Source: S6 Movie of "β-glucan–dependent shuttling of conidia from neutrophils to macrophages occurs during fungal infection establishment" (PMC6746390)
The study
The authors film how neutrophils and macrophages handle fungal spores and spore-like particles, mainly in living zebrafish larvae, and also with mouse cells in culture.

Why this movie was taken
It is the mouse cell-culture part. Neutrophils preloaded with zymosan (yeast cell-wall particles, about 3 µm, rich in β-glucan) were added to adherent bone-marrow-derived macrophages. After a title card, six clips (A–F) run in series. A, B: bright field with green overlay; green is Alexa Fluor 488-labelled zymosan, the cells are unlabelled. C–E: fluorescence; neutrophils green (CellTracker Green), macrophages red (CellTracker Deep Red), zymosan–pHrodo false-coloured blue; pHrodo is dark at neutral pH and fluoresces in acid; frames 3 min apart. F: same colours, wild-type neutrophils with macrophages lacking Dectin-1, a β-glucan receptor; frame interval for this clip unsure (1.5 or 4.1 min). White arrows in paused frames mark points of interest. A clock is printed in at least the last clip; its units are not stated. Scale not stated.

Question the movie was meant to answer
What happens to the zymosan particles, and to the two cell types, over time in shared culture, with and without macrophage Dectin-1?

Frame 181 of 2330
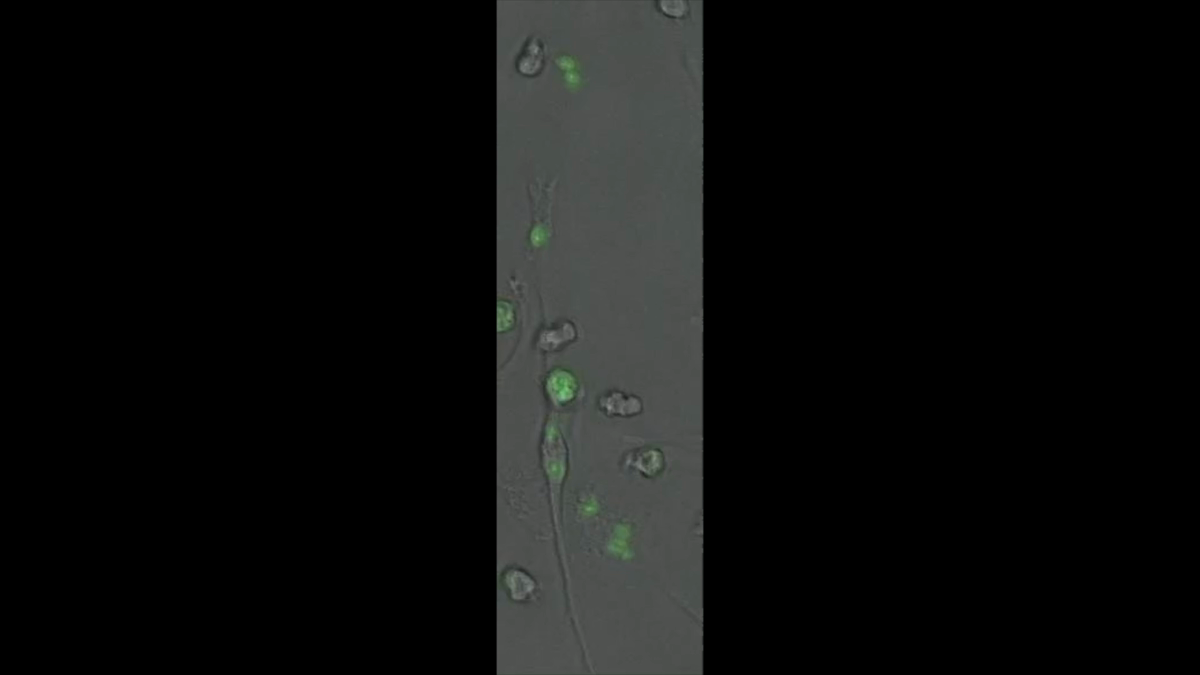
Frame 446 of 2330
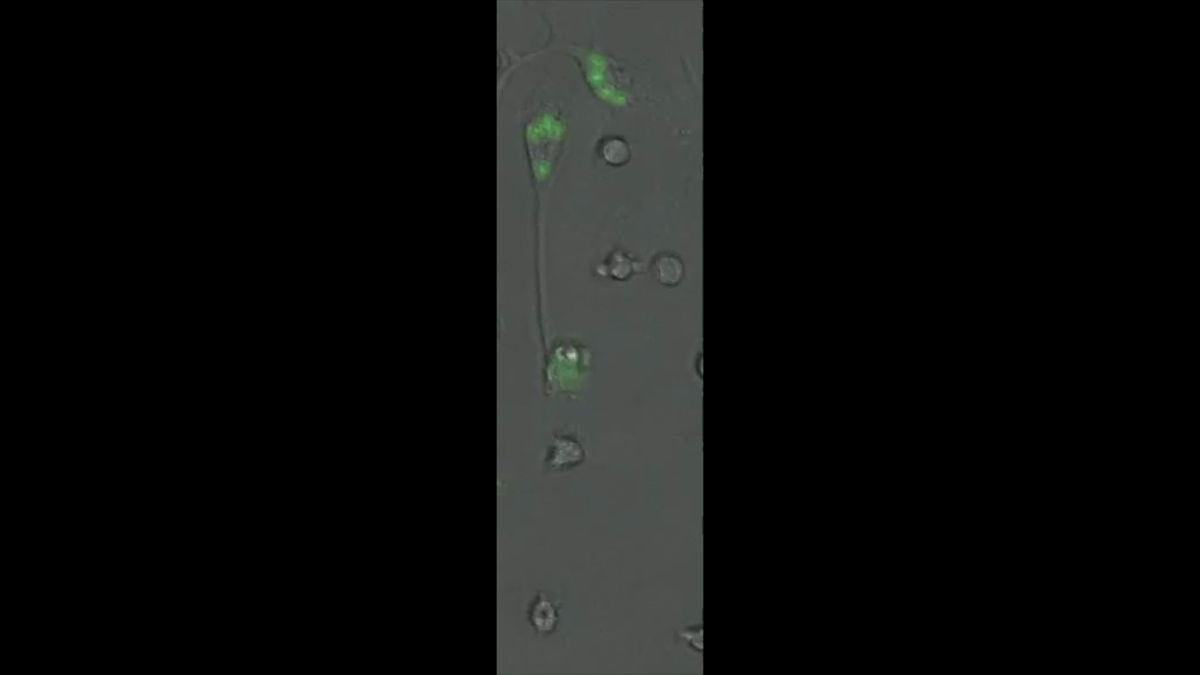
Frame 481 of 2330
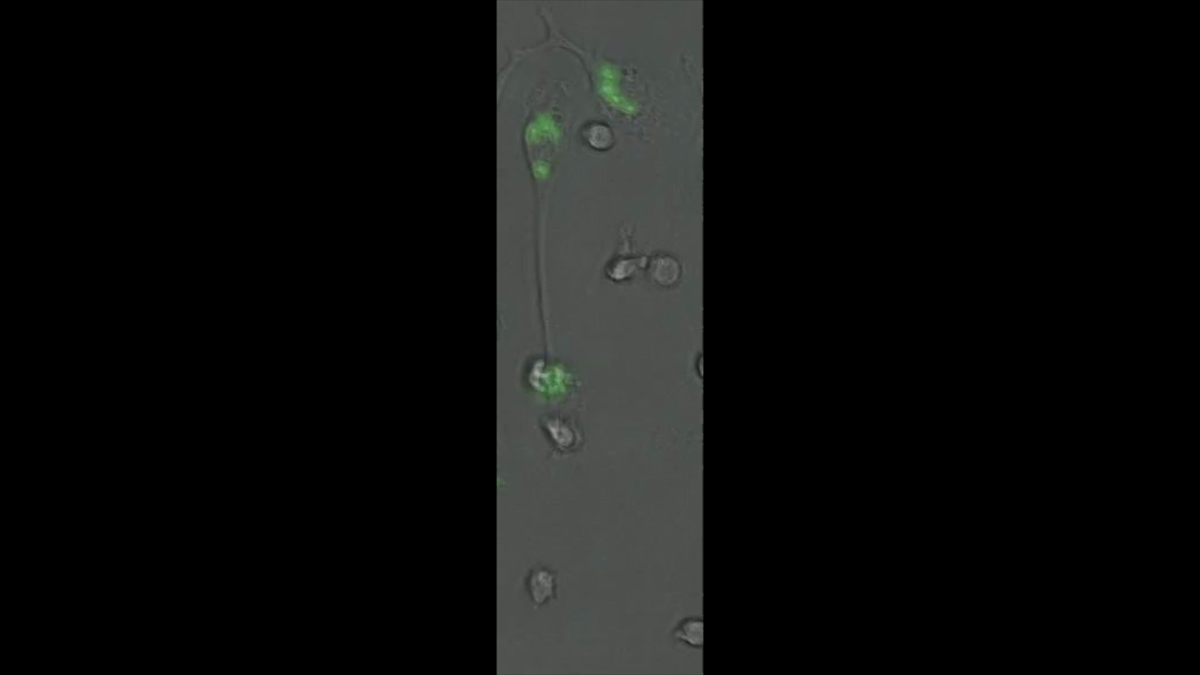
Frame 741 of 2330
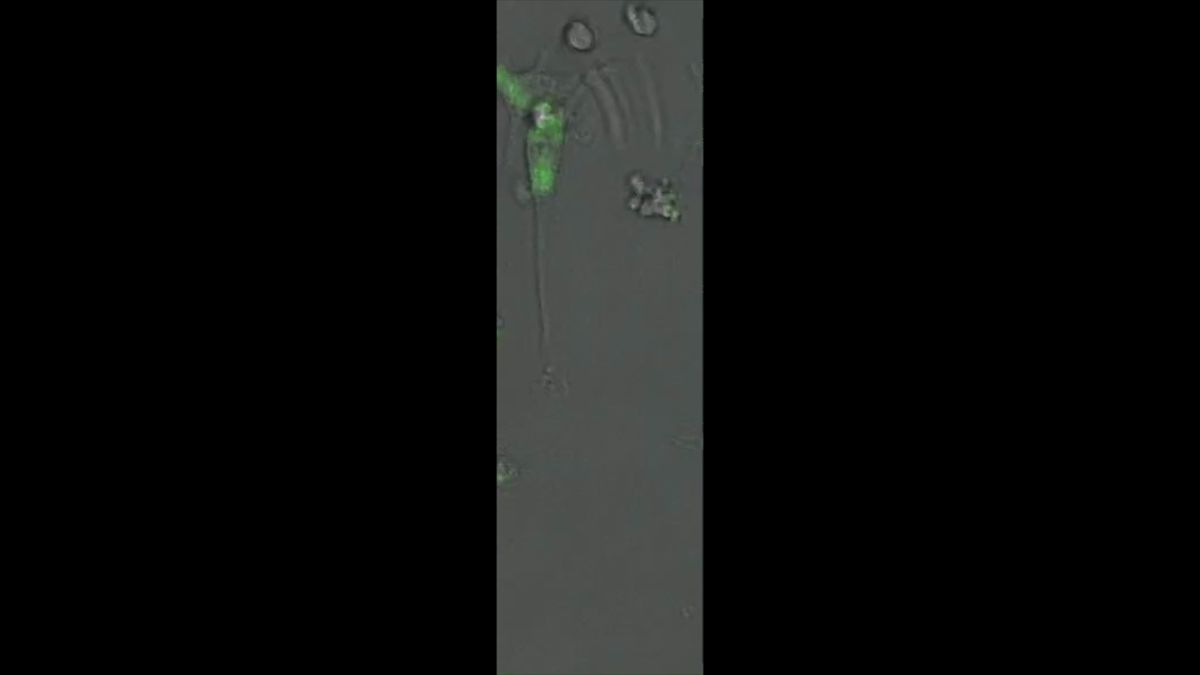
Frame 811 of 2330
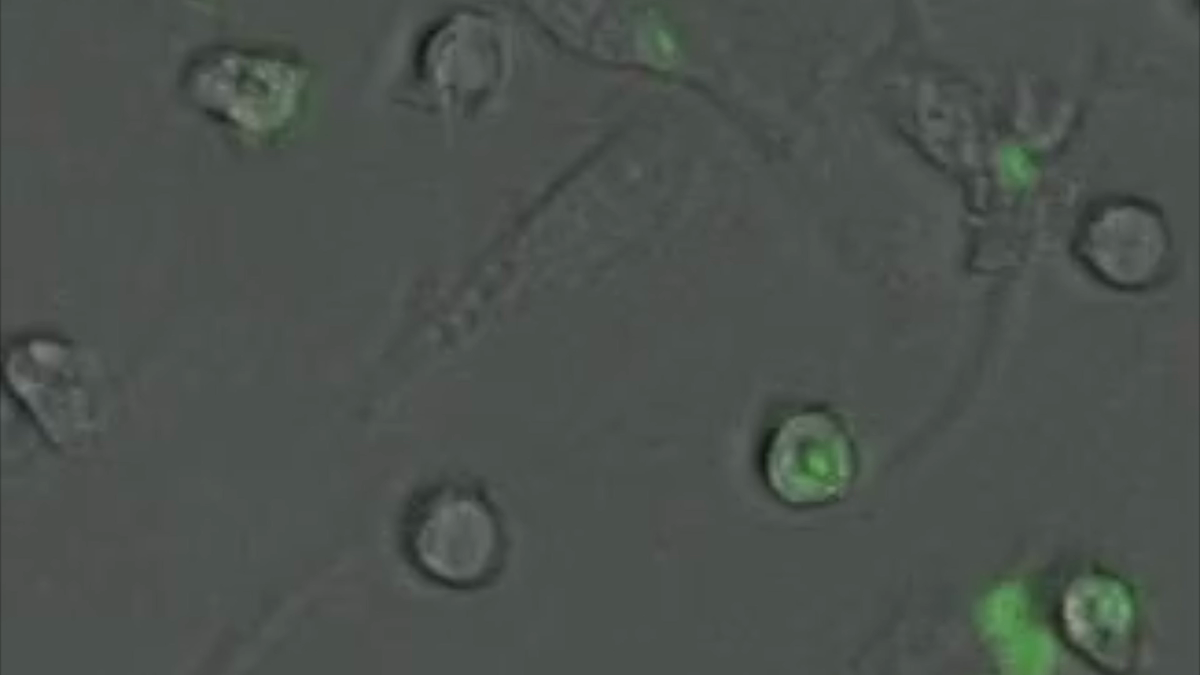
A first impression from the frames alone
Macrophage carries a bulky zymosan mass along a thin tail to its body. After the donor parts from its load, the compact mass stands successively higher on the tail (frames 536, 602, 668) and joins the rear cluster by 735–741, while the tail tip and body hardly move. Tail retraction therefore cannot explain the travel. The tail of a migrating macrophage is usually regarded as trailing structure awaiting retraction; here it behaves as a collecting arm. Microtubule motors or rearward surface flow are inferred, and whether the mass is inside the tail is unresolved because it is wider than the tail.

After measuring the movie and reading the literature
Macrophage hauls captured yeast particles along its tail
In one filmed macrophage, a clump of yeast-wall particles left on its thin tail by a neutrophil travelled about 50 µm along the tail into the cell body, while the tail tip and body stayed nearly still; what moved it was not tested.

What moves the cargo, and whether it is inside the tail, could not be tested: the clip has no membrane or cytoskeletal label and no inhibitor, and a landmark kymograph failed. The claim kept is the movement itself, in one of one loaded long-tailed macrophage followed. Neither of two other movies opened shows it.

In clip A a macrophage lies with its body at the top and a long thin tail running down. A round neutrophil full of green zymosan sits beside the tail, which shortens until its tip lies at this neutrophil. The neutrophil pulls away and leaves a compact green mass on the tail. The distance from mass to the front particle cluster then falls from 237 to 48 px. The cluster wanders by 5.6 px (SD), though a granule at the rear of the body shifts by up to 27 px. The tip reads 398 px after frame 560; earlier its stillness is by eye only. Fluorescence holds near 28,000 units, three to four granule equivalents, and adds to that of the granule it joins. Tail retraction therefore does not explain the travel.

Scale and clock are inferred from Fig 7A, reading its clock as hours:minutes. The mass covers about 50 µm in about two hours: 0.16 µm/min at first, a pause, 0.48, then roughly 1.4-1.5 on entering the body. About a quarter of steps are not bodyward.

A second, unlabelled grey body complicates matters. It moves tipward while the mass moves bodyward, meets it at about frame 585, slips behind and follows it in. The mass was already moving before contact and paused during it, so pushing is not the sole cause. Yet speed rose as contact began, and the fastest sustained travel came after the grey body was behind, so help from it is not excluded.

The favoured reading is inward transport of a large phagosome within the tail. For it, the tail tapers into the bulge on both sides. Against it, the mass is off-centre at times and its early speed is about a tenth of the 2.3 µm/min known for 3 µm phagosomes (PMC5719076). Outside carriage remains possible.

The nearest paper opened, PMC9674339, describes phagosomes carried from microglial branch tips to the body. What is left as new is the setting: a trailing, recently retracting macrophage tail receiving a neutrophil's load. The source paper shows the mass half-way along the tail in Fig 7A viii but does not describe or measure its travel.

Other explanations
(1) Mass outside the tail, carried by surface or actin flow and engulfed at the body: about 0.22. For: wider than the tail, irregular outline, off-centre in 561-637, slow. Against: the grey body moves tipward while the mass moves bodyward (about 553-593), unlike one uniform flow, unless it crawls by itself.
(2) The grey body pushes or drags the mass: about 0.13. For: speed was higher (0.28) in the interval when contact began (577-593, about 585), and fastest sustained travel followed its passage to the rear by 617-641. Against: the mass already moved at 0.16 in 529-577 with the grey body ahead and apart; it paused in 593-617 while they touched; the grey body trails with a gap at 689-705.
(3) Tail shortening: under 0.03. Tip and body nearly still; purely local contraction is untested.
(4) Drift, splice or swapped cargo: under 0.02; the only repeated frames are the paused arrow, 453-477.

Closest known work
Nearest, PMC9674339 (opened, passages read): zebrafish microglia form phagosomes at the tips of long branches (mean 20 µm) that 'are subsequently transported towards the microglial cell body'. Same: large cargo taken on a thin extension and carried to the body. Left as new: the extension is the recently retracting tail of a cultured mouse macrophage, and a neutrophil supplies the load.
PMC5719076 (opened, passages read): 3 µm phagosomes in macrophages move persistently to the nucleus at 2.3±0.3 µm/min, dynein-dependent. Same: direction and persistence. Differs: not along a long tail; ours is slower.
PMC4752818 (search listing only): dynein clusters on phagosomes.
PMC3004962 (search listing only): bacteria transported through macrophage filopodia.
PMC3791455 (search listing only): macrophage filopodia hook bacteria.
Searches for uptake or transport on a trailing macrophage tail and for surfing along nanotubes found no direct match; the search covers titles and abstracts only.

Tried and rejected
Landmark kymograph along the tail: too noisy and compressed to decide, so the landmark refutation test is unmet except for the tip. Nearest-neighbour neutrophil steps (median 17 px per 4 movie frames) have insecure identities and serve only to reject a seconds clock. Automatic tip reading before frame 560 was discarded. A claim that tail width limits speed was withdrawn to a suggestion: width was not measured and the grey body is a confounder. Tail retraction and drift were rejected.

